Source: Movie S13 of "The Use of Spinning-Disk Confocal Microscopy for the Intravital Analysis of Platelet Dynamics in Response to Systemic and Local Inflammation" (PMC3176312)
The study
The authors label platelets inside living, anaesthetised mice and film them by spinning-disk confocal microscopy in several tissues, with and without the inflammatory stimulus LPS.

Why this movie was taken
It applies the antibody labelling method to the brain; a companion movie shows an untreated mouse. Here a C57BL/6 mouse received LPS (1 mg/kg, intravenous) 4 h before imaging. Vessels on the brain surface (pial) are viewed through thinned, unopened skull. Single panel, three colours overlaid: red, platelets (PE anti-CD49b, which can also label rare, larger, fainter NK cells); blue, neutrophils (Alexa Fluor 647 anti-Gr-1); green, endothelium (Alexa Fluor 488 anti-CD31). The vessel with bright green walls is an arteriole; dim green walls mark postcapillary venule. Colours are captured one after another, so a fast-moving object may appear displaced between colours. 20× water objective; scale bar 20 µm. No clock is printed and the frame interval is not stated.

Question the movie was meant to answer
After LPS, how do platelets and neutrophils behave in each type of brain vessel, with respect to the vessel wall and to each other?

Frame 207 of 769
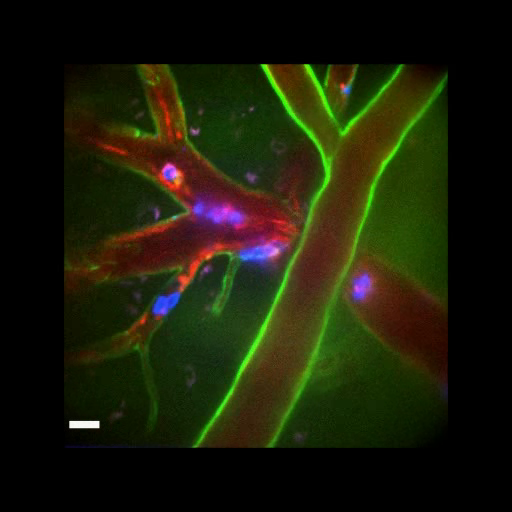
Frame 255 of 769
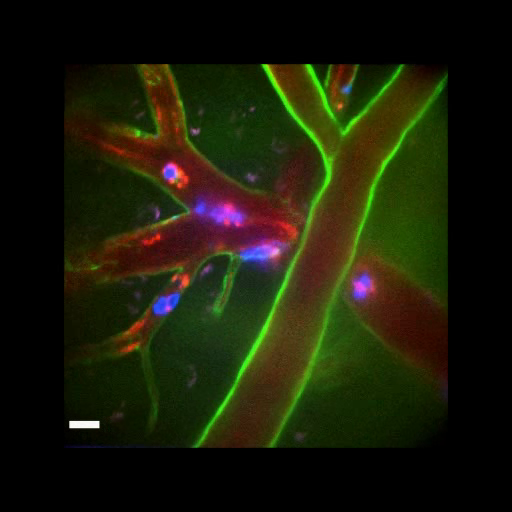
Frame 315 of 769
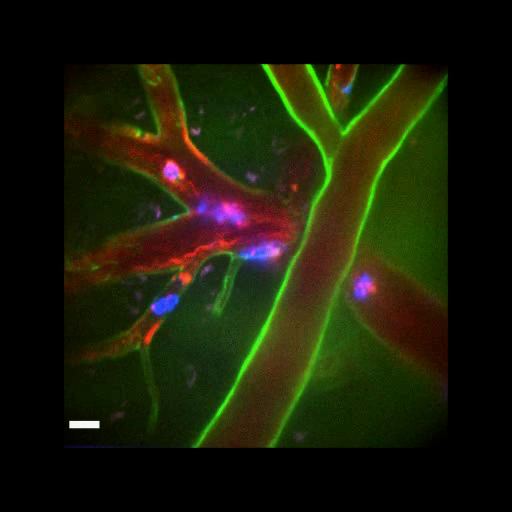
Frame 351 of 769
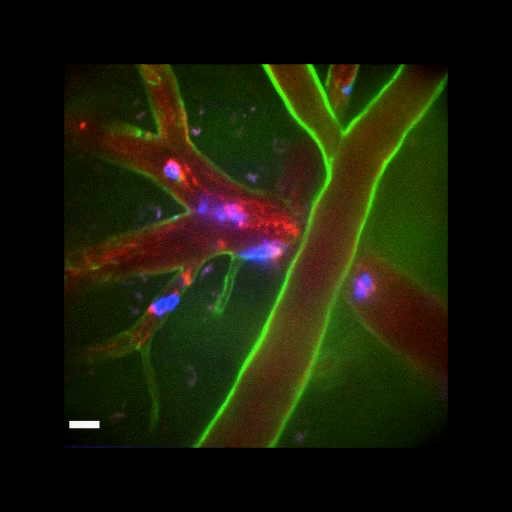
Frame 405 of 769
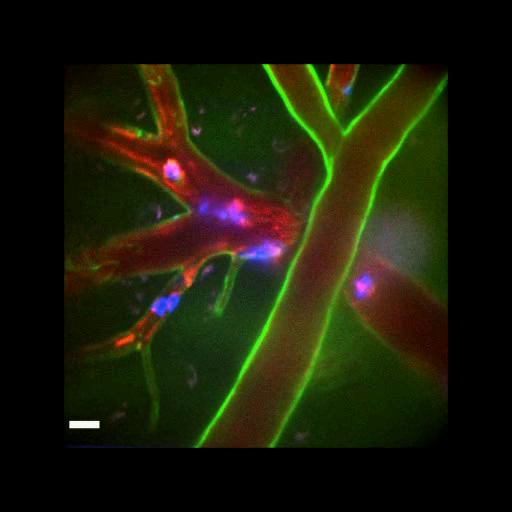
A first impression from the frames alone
CD49b moves from a ring and downstream tail to cover most of the same neutrophil. Early on, a Gr-1 centre is ringed by CD49b. By about 315-405 CD49b overlaps most of the body, leaving the clearest Gr-1 patch toward one end, and this persists to 767. The redistribution is directional and lasting, unlike the changing platelet streams. Platelets may migrate or spread over the cell's luminal face, the cell may turn, or the neutrophil may expose its own alpha-2 integrin (CD49b) or bind antibody. The almost bare narrow-branch cells in the same field argue against a general time-dependent antibody effect.

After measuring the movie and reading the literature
Platelets step by step cap an arrested neutrophil
In an inflamed brain vein, one stationary neutrophil (1 of 5 neutrophil-label objects filmed) goes from having platelet label around its rim and on a small tail to being mostly covered by it; the likeliest, but untested, cause is more platelets sticking to it.

What cannot be tested comes first. This movie has one plane, one platelet label and no control antibody. It can show where CD49b label goes, but not prove that all of it is platelets or why it goes there.

After LPS, neutrophils arrest in brain-surface venules and catch platelets. One of five neutrophil-label objects changes from a ring with a tail to a cell mostly covered by label. The change is real: red over its centre rises from a median of 119 before frame 270 to 223 after frame 383, and total red around the cell rises by 45-66% whatever radius is used. So label is gained, not just moved. The Gr-1 signal stays steady in brightness.

The gain is uneven. It climbs over frames 275-317, drops back, and makes a lasting jump between images 377 and 383. Earlier jumps of similar size were brief, from passing label, so the jumps alone do not prove platelet capture. Two beads beside the cell kept their places while the first gain occurred; this argues against turning then, but the beads were gone before the lasting jump. Sharpness of both nearby walls and of the cell's own edge did not change at that jump. However, a second neutrophil object on the right rose over the same interval, and that counts against a purely local cause. A neutrophil in the narrow branch remained nearly bare, against general antibody uptake.

The best reading is capture and retention of more platelets with loss of the tail, at about 72% for this cell. Other movies show that such gain happens but is a minority outcome: 2 of 32 objects in the CD41-YFP liver movie, where the platelet label is genetic, with only one keeping it; and 1 of 16 in the CD49b liver movie, where five lost cover. None of three neutrophils gained platelets in an untreated liver, and no adherent neutrophils were seen in untreated brain.

The source paper already reports the kind of behaviour: platelets adhere mostly to neutrophils in brain venules, and in liver cover them, flow over them and tear off. Its Figure 5B shows this same cell in the ring state only. In lung, growth of neutrophil-platelet aggregates in place is published. What is left as new is a single-cell time course. A change in the neutrophil's own polarity could underlie it, following the proposed uropod binding site, but this is untested and I hold it unlikely to be shown by these data. The finding is real but ordinary.

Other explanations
Cell turning, or existing platelets sliding over it: ~13%. For: red offset shifts; beads cannot exclude a turn after frame 329. Gr-1 long axis changes 43°→63° but before the cap. Against: beads fixed while cover first rose; total red rises, though tilt could bring hidden label into the plane.
Focus change, ring to cap: ~7%. For: one plane; right-hand object rises at the same step; Gr-1 area falls 17%. Against: lower wall sharpness 7.72 vs 7.78, upper wall 10.26 vs 10.10, cell Gr-1 edge slope 51.0 vs 50.8 across the jump; half-max radius 8.2→7.5 px slowly. Seven autofluorescent spots show no common step: mostly small declines, one 131→115, one 46→54 earlier.
Neutrophil's own CD49b or antibody/Fc binding: ~5%. Against: bursts and reversal; one narrow-branch object stays at 0.00-0.06. Untested by controls.
Gr-1 bleaching or colour overlap: ~3%. Against: visible in red alone. 
Other four Gr-1 objects: right-hand 0.23→0.50; confluence 0.27→0.49 late; confluence 0.21→0.36→0.23; narrow branch ~0. They do not share one time course.

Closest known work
Nearest: PMC3176312 (opened), the source paper: platelets cover, flow over and leave arrested neutrophils after LPS. Left as new: only the time course of one brain neutrophil going from ring and tail to a lasting cap.
PMC10906226 (opened, passages): in lung, platelets labelled with anti-CD49b accumulate on neutrophil-platelet aggregates that grow in place over minutes. Differs: lung, smoke plus influenza, large occlusive aggregates.
PMC5116072 (opened, passages): activated platelets bind intravascular neutrophils through P-selectin/PSGL-1; suggests the luminal uropod as the site. Differs: lung, no single-cell coverage sequence in passages read.
PMC6828708 (not opened, abstract opening): adherent neutrophils shape flow and promote platelet aggregation in venules.

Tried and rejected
A first tracking window cut off the cell; discarded and re-measured. The scale bar was picked up as an object in the main movie, S10 and S9 and a drawn arrow in S7; removed from counts. Local focus, beacon and neighbour tests were added on checking; they argue against focus loss but revealed the simultaneous rise in the right-hand object and the transient pre-change jumps. The untreated CD41-YFP control was added; with only 3 neutrophils it is weak. Searching for CD49b on neutrophils found no case in the titles and abstracts returned.

